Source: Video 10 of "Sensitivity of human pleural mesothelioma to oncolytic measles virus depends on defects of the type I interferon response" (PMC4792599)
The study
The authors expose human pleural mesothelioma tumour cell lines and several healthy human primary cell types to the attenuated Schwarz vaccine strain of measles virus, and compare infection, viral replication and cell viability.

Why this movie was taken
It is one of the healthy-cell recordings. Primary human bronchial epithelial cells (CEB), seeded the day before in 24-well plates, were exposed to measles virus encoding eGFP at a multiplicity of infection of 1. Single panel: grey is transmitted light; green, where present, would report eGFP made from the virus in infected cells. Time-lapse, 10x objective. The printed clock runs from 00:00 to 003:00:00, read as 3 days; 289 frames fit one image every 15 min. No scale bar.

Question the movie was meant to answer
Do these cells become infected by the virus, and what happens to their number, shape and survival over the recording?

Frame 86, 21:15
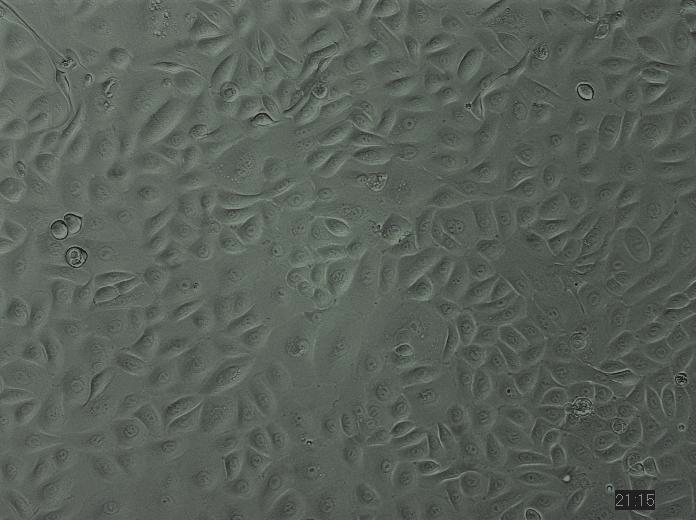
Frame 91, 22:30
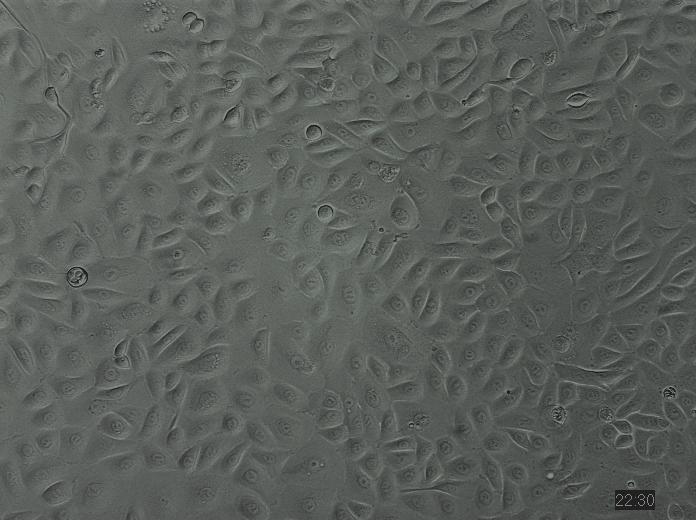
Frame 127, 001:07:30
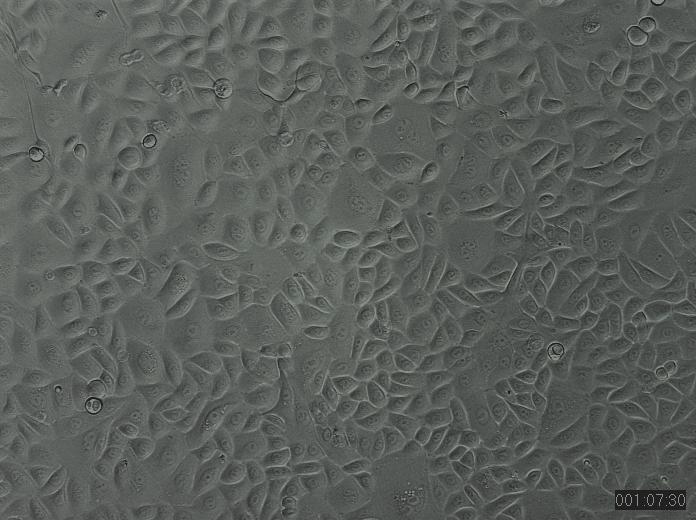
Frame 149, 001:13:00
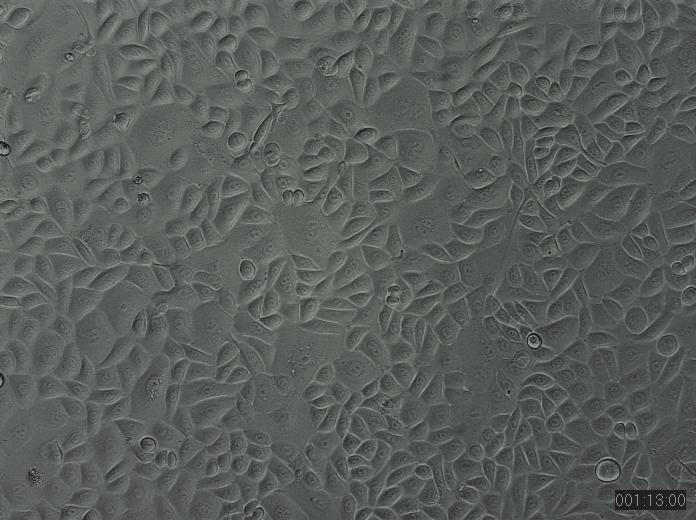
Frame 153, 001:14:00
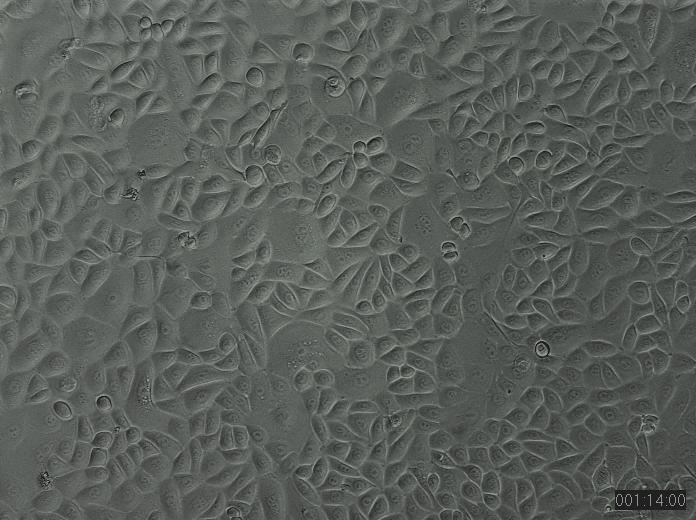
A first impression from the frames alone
One giant flat cell seems to stay undivided for over 30 hours, then rounds up, forms unequal lobes and returns as one giant flat cell. Seen: sampled frames show a broad cell with a granular centre at nearly continuous positions from about 20:30 to 002:03:15, while small cells multiply around it. At 002:07:30 a very large, strongly round cell with internal structure sits at that position. From 002:09:30 a broad granular flat cell is there again and persists. The earlier notes recorded a metaphase-like bar at 002:06:15 and unequal lobes at 002:07:00, but treated this as an isolated late event. Inference: this is one long-lived cell that slipped out of mitosis or failed cytokinesis, so these giant cells may be maintained by slow, failed cycles instead of permanent arrest. Known: failed cytokinesis doubles ploidy. Identity rests on position in sparse frames, and a hidden daughter is possible.

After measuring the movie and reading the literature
A giant cell fails to divide twice
In a film of normal human airway cells, one large cell splits in two and its halves rejoin; the resulting giant cell stays single for about 45 hours, then rounds up, splits into unequal halves and again appears to rejoin as one giant cell.

The question is whether the giant flat cells in this bronchial epithelial culture are dead ends or still cycle. What cannot be tested here comes first: there is no membrane or DNA label, so nuclear number and ploidy are inferred, and there is no uninfected film, so the cause is unknown.

The first reader linked a broad granular cell to a late, lobed rounding event from sparse frames. Followed closely, the link holds. The field drifts smoothly, without spliced frames. The cell was followed by eye through closely spaced frames, and a forward tracker started at frame 36 ended on it at 213; a backward tracker lost it. At 53:30 it retracts, becomes a sphere of about 15 px radius, shows a metaphase-like bar, then two streaks, and at 55:00 cleaves into unequal lobes. The small lobe flattens, the larger lies over it and spreads, and one broad cell remains to the end. Its area is within the earlier range, not half. However, the round body at 223-224 is no larger than the upper lobe, so a hidden sister is not excluded.

Traced back, the giant cell itself came from a failed division. A large cell cleaved at 06:00; its daughters looked separate for about an hour, then drew together and by 08:15 shared one body with two nuclei. The lineage therefore appears to have failed twice, 49 h apart.

Of 11 large mitoses followed, 6 rejoined, 3 separated, 1 died and 1 is unresolved; without the target, 4 of 9 rejoined. The clearest made two spheres and became one again at the mother's original radius, which one daughter could not supply. One rejoined cell stayed round and may be cell-in-cell. About 7 readable ordinary divisions all separated, too few to compare. Two other movies gave no fair test.

Late furrow regression or re-fusion of unabscised sisters fits best. Slippage does not, because cleavage is seen. A viral syncytium is unlikely: the cell has no green excess and the authors report no infection of these cells.

Figure 2 and all three supplementary pages show nothing on division or ploidy. The nearest paper shows chrysotile-treated cell lines dividing, re-fusing and failing again; immortalised bronchial cells do so with asbestos, and hepatocytes regress their furrows late. What remains new is a repeat failure in one primary airway lineage without such an agent: a good example, not a new mechanism.

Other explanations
1. Hidden or stacked second daughter after the second mitosis (about 0.17). For: the larger lobe lies on the smaller at 223-224; the round body is only the size of the upper lobe. Against: flat area is not halved, no border or second cell through 288, and (a), (b), (d) end as one cell.
2. One sister engulfing the other (about 0.05 for the target, perhaps 0.3 for c). For: ring-in-ring look at 224-225; lasting round body in c. Against: the disc fades into an ordinary granular zone in 1-1.5 h.
3. Mitotic slippage (about 0.03). Against: cleavage lobes.
4. Identity swap (under 0.03). Against; for: only the forward tracker held.
5. Viral syncytium (under 0.05). Against: no green excess at the cell in 12 sampled frames; paper reports no CEB infection; sisters of one mitosis are what join. Indirect effects of virus or light are untested.

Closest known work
NEAREST: PMC4891019 (opened). RPE-1 and LC-HK2 time-lapse with chrysotile: sisters fuse hours after division, and multinucleated cells re-enter mitosis, split into several and re-fuse. Same behaviour including repeat failure; differs in fibre treatment and cell lines.
PMC5355243 (opened): immortalised bronchial HBEC; after chrysotile 32% of bipolar mitoses of binucleated cells fail again, while untreated mononucleated cells fail in 0.92%. Differs in asbestos and immortal line.
PMC11090133 (opened): human hepatocyte organoids regress furrows late; binucleated cells cycle again. Differs in tissue.
PMC9957731 (abstract only): giant cancer cells by abnormal mitoses.
LEFT AS NEW: repeat failure in one lineage of primary bronchial epithelial cells without fibre or drug; not found in 7 searches.

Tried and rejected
First ring detector too strict, second too loose (1,530 tracks); a stricter one gave 14 candidates, most inspected in a check and the last two (near 665,300) in checks. Backward tracker failed. Circle fit failed at 23-24 because focus contrast is reversed; radial profile used. Ordinary-division control gave 11 candidates, about 7 readable, so no rate or test is claimed. Registered averages did not settle nuclear number after the second mitosis. Absence in the other movies is not used as evidence. Case 369,77 was upgraded from probable to rejoined, and 71,212 stays unresolved, after re-viewing every frame. Slippage was rejected.

